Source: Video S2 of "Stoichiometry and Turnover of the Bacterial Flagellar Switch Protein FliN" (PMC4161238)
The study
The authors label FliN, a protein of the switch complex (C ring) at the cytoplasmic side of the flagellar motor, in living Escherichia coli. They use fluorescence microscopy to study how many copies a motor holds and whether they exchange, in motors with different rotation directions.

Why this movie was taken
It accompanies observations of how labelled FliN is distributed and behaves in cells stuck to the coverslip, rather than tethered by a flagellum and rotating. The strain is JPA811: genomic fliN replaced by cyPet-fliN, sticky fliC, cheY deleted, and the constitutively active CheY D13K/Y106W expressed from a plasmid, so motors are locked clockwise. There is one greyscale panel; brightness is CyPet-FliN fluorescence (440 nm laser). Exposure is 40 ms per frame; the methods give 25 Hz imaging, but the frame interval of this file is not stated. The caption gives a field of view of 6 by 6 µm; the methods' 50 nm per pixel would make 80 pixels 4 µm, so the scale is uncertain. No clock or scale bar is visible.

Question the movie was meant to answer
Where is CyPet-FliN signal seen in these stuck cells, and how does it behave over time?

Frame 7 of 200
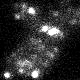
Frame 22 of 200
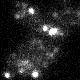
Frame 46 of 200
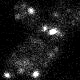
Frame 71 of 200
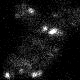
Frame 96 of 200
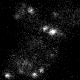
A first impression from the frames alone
A FliN focus that stays put for about 45 frames becomes mobile and resolves into two. Seen: until about frame 46 this focus holds position much like its neighbours. It lengthens by frame 52 and shows two lobes by frames 57-63. The remaining lobe also lies slightly to the opposite side of the original centre, so the parts may have moved away from each other rather than one leaving a fixed partner. Neighbouring foci do not shift. Inference: two overlapping inner-membrane complexes drifting apart is the simplest reading. The late onset after a still period also allows release from an anchor, fission of a clustered assembly, or loosening of the envelope or basal body caused by the 440 nm light. The background describes neither the splitting nor its timing.

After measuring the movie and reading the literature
One bright motor-protein spot separates into two
In one E. coli cell, one overexposed spot of the flagellar switch protein FliN (1 of about 17 in the movie) separates into two spots that both move, most simply because two clusters had been lying too close together to tell apart.

The flagellar switch protein FliN forms a ring at the base of each motor, and a completed motor should be fixed in the cell envelope. The first reader saw one bright FliN spot at the edge of a stuck cell hold still for about 45 frames, then become two.

The split is real but single: one of about 17 early foci in this movie. Fits that ignore clipped pixels put the centres 2.5 px apart in frames 46-50, 4.3 px in 51-55 and more than 10 px by frames 131-150; one spot no longer fits after frame 51. Seven other measured foci stay in place, so drift or cell movement does not explain it.

The still period does not hold. The blob is overexposed, with 44 clipped pixels in frame 1. In frames 25-30 its right side brightens and its left side dims, far beyond five other foci, and then it returns. It was moving, perhaps as a whole. Its right flank also rises gradually before the visible split.

I could not resolve two emitters before the split; the same fit gives similar distances on ordinary spots. The blob is, however, broader in its narrow axis than ordinary spots scaled and clipped to match (1.97 against 1.52-1.68 px), though not in its long axis. Brightness relative to one neighbour is steady through the split, but rises by a fifth to a third against two others, so a small arrival cannot be excluded; none is seen.

Afterwards both parts move. The dimmer is about 0.6 of a neighbouring spot and the brighter about 1.0. If that neighbour is a typical clockwise motor, the dimmer holds about 66 FliN molecules, within the 20-80 given for moving spots. The brighter part shifts about 3 px over frames 109-120. The reader was right that both parts move, though most of the partner's motion is late.

The simplest account, at about 65 %, is two neighbouring assemblies that became resolvable as they moved apart. A linked pair that separated is the main rival, because the early excursion may be joint motion. Fission and light damage are untested. Video S3 has no clear split, but one dim spot moves beside a fixed bright one; Video S1 shows rotating cells and cannot test this.

The paper presents this video as showing moving FliN spots, suggests unanchored incomplete complexes, and notes that close motor pairs may go unresolved. It does not describe this separation. Bacillus subtilis also has a mobile minority of basal bodies. This is a new instance of a known kind. Unclipped raw frames, a FliF or FliG co-label and varied light dose would decide.

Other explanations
1. A linked or docked pair that came apart around frames 45-51: about 20 %. For: about 50 frames in close company, possible whole-blob excursion at 25-30, later mobility of the partner. Against: graded onset; no test of linkage; x-steps of the two spots afterwards uncorrelated (-0.03), though y-steps correlate at 0.41.
2. Fission of one FliN assembly: about 8 %. For: roughly conserved brightness. Against: the parts are about 1.0 and 0.6 of a normal spot; the blob was already broad in its narrow axis. Not excluded.
3. Light-induced loosening of basal body or envelope: about 4 %. For: partner moves late, after much illumination. Against: seven other measured foci in the same light stay put; the S3 mobile spot moves from the start. Dose untested.
4. Drift, focus change, cell-edge movement or arrival from outside: about 3 %. Against: fixed neighbours, stable control widths, no approaching spot. Clipping explains the apparent stillness, not the split.

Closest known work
PMC4161238 (opened): same movie; reports moving FliN spots and unresolved motor pairs. Left as new: that one focus resolves into two, its timing, and that the brighter, motor-bright part also moves. PMC12153297 (opened, passages): B. subtilis FliM-GFP basal bodies mostly stationary, a mobile minority, more early in assembly or with a mutated rod; cites E. coli basal bodies with free and restricted diffusion (its ref. 104, not read). Different organism; no splitting in the passages found. PMC10128058 (opened, word search only): FliM copy number; no moving spots or pairs found.

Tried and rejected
Two-Gaussian separation as proof of two emitters before frame 46: rejected, controls give similar values, although noise-only simulations had looked sensitive. Frames 25-30 as proof of relative motion inside the blob: withdrawn, since the opposite flank falls. Strict flux conservation: softened, since two of three controls disagree. Drift: rejected by fixed foci. No diffusion coefficient given: frame interval unstated, and the 6 um field conflicts with 50 nm/pixel.

